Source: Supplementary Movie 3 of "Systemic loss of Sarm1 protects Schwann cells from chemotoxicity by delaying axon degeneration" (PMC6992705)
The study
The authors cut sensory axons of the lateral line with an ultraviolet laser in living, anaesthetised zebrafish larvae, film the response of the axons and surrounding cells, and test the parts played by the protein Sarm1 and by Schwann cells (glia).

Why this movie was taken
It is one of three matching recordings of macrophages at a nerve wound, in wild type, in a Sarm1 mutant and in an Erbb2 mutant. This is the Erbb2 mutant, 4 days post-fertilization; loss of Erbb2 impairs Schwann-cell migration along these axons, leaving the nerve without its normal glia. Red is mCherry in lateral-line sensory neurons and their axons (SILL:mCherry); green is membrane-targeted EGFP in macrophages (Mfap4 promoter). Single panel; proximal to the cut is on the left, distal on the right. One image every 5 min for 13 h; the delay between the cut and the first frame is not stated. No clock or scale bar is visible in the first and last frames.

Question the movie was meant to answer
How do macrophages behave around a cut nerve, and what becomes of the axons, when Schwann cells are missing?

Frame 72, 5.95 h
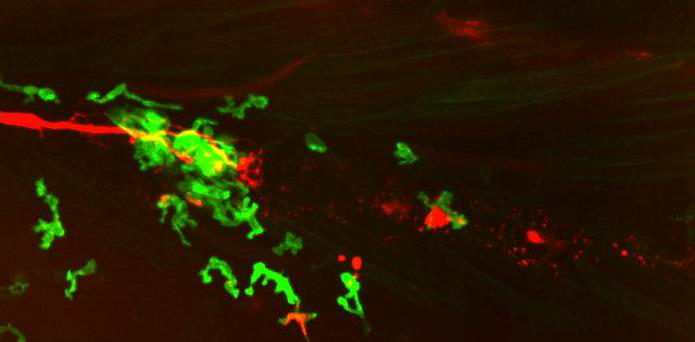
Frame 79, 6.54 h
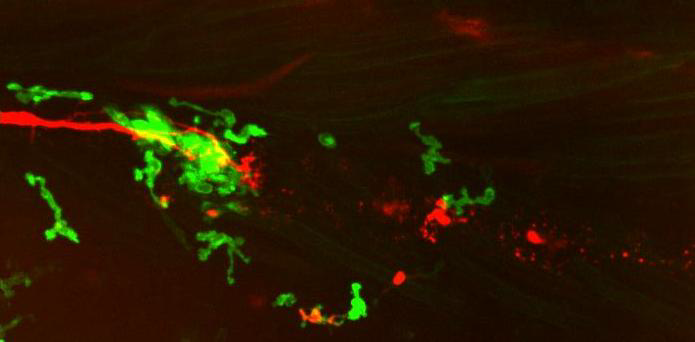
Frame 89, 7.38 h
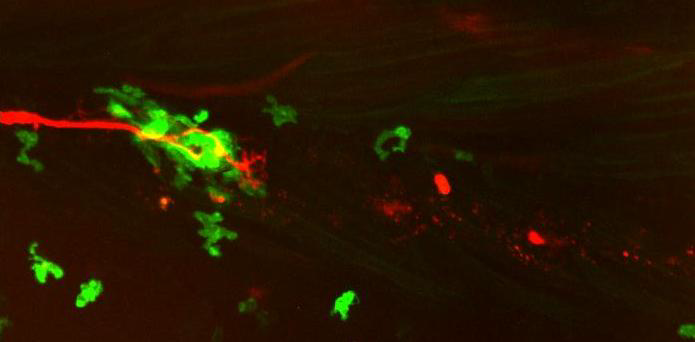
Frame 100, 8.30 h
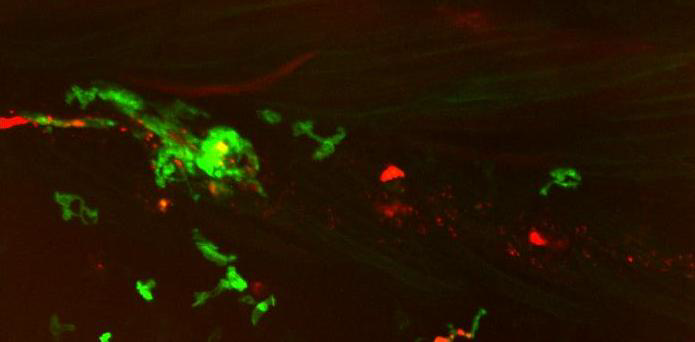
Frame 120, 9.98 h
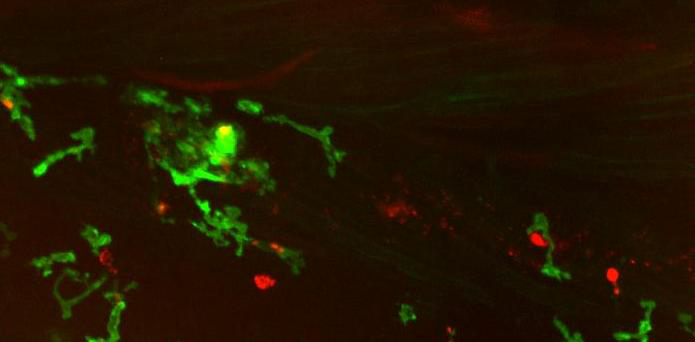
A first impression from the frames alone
The axons on the cell-body side of the cut also disintegrate, about two hours after the severed distal axons. Seen: the stump knot is lost by frame 93, the strands bead at frame 96, most of the visible nerve is a string of fragments by frame 97-98, and little remains by frame 120. Known: a proximal stump usually survives and can regrow, and in the matching wild-type and Sarm1-mutant recordings it stays continuous for 13 h. Other work reports more neuron death after cutting lateral-line axons in erbb2 mutants (PMC4457030). Inference: axons without normal glia may turn a local cut into loss of the whole neuron or a long die-back. An unseen break nearer the ganglion is an alternative: it would make this stretch a second severed segment with its own lag. Imaging damage and macrophage attack also remain possible.

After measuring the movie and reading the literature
Nerve also crumbles on its cell-body side
In one glia-poor zebrafish larva, the piece of cut nerve that should still be joined to its cell bodies crumbled within minutes, about two hours after the cut-off piece did, but the cause lies outside the picture and other published mutant fish kept this piece.

The cause of this event could not be tested: the cell bodies and upstream nerve are outside the field, there is one erbb2 recording, and no uncut erbb2 nerve was filmed. The event itself is clear.

When a nerve is cut, the part beyond the cut dies, while the part still joined to its cell bodies normally lives and regrows. In this larva, whose nerve lacks its normal glia, both are lost (1 of 1 erbb2 movie). The distal axons bead at frame 69 and are in pieces by 70-71. The proximal tip, still branched at frame 90, is gone by 92. The strand behind it is continuous at 96, beaded at 97 and half empty at 98; a swollen piece at the left edge lasts until about 113-116. The lag is about two hours. In-focus fragments exclude bleaching or defocus.

In the two matching controls, one wild-type and one Sarm1 larva, the proximal nerve is continuous in all eight frames sampled, although the Sarm1 stump dims before regrowing.

The loss is not a gradual retreat. The proximal bundle thins over hours and then most of it breaks within a few frames, a swollen piece facing the cell bodies lasting longest. The severed distal segment in the same movie behaves alike. Most of the stretch breaks before macrophages reach it. I infer, without direct evidence, that these axons lost support from their cell bodies, by an upstream break or by damage or death of the ganglion cells. Against an upstream break, I could not find a free end at the frame edge, the tip looked lively until shortly before, and the direction of breakage is weak evidence: flat inside the strand and noisy in wild type. A small tissue jump precedes tip loss, so strain or a failing preparation remains possible, although macrophages stay active.

Missing glia as the sufficient cause is weakly placed. The source paper's erbb2 example keeps its proximal stump at 6, 24 and 48 h. In PMC4457030 cut erbb2 ganglia had 9% fewer neurons than uncut at 48 h and a third fewer at 120 h, and their nerves regrew, slowly. This largely meets the first reader's refuting condition for a general rule, though not for an occasional severe outcome. The set-back stumps in Fig. 6b, c hint at die-back without glia, but there the proximal side was short while the distal axon still stood.

What is left as new is the abrupt, live-filmed loss in one animal, not mentioned in the passages and figures examined. Filming ganglion and stump together in several cut and uncut erbb2 larvae would settle it.

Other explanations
1. Glia- or Erbb2-dependent die-back or whole-neuron death after a cut (about 30%). For: cut erbb2 ganglia lose neurons and cut wild-type ganglia do not; Fig. 6b, c stumps at 6 h are clubbed and set far back from the gap. Against: published neuron number is only 9% below uncut at 48 h (51.3 against 56.5), a third below at 120 h (42.3 against 63.2); erbb2 nerves reached somite 5 by 24 h, with abnormal slow regrowth in all 10 fish. The Fig. 6b example looks longer at 24 and 48 h than at 6 h, and was short while its distal axon still stood, the reverse order to this movie. Near-synchronous fragmentation is not gradual retraction.
2. Imaging damage, mounting pressure or a failing larva (about 20%). For: a small tissue jump at frames 85-86 and 90-91, general red dimming, 13 h of imaging; no uncut erbb2 control. Against: macrophages stay motile, turnover 0.61-0.65 before and 0.68-0.77 after; two larvae of other genotypes kept their stumps for 13 h.
3. Macrophage attack (about 4%). For: a dense cluster sits on the stump for hours, and the tip lost first lies in it. A macrophage also touches the nerve near the left club at frame 96. Against: at frame 97 most of columns 20-90 fragments without macrophage contact; cells collect debris at 98-101.
4. Focus, bleaching or splice artefact (about 1%): in-focus fragments and no duplicate frames.

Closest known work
Nearest: PMC4457030 (opened). Same nerve, laser cut and gene: erbb2 ganglia lose neurons after a cut (51.3 against 56.5 at 48 h; 42.3 against 63.2 at 120 h), wild type do not, and regrowth is weak. What is left as new: abrupt fragmentation of the whole visible proximal stretch within hours, seen live, in one larva.
PMC3780720 (opened): acute degeneration at both ends beside a cut, then lag and fragmentation of the disconnected part, including larvae without Schwann cells; late proximal loss not described in the passages read.
PMC4214607 (opened): axons without Schwann cells regrow erratically with retraction; not synchronous fragmentation.
PMC7382949 (opened): sarm1 proximal axons regrow past the surviving distal segments.
PMC5109185 (abstract only): calpain-dependent proximal fragmentation near an optic-nerve crush.
PMC9915495 (abstract only): laser axotomy causing retrograde axon degeneration and neuronal death in human cultured neurons.

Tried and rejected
Rejected: duplicate or spliced frames; bleaching or defocus as the cause; macrophages as the trigger along most of the strand. Inconclusive: search for a free cell-body-side end at the left edge; specimen jump, small and not shown to tear the nerve; direction of fragmentation, which is too noisy in wild type and flat inside the proximal strand. No search hit described late proximal fragmentation in this nerve. Not runnable: ganglion view, second erbb2 larva, uncut erbb2 control, death marker.

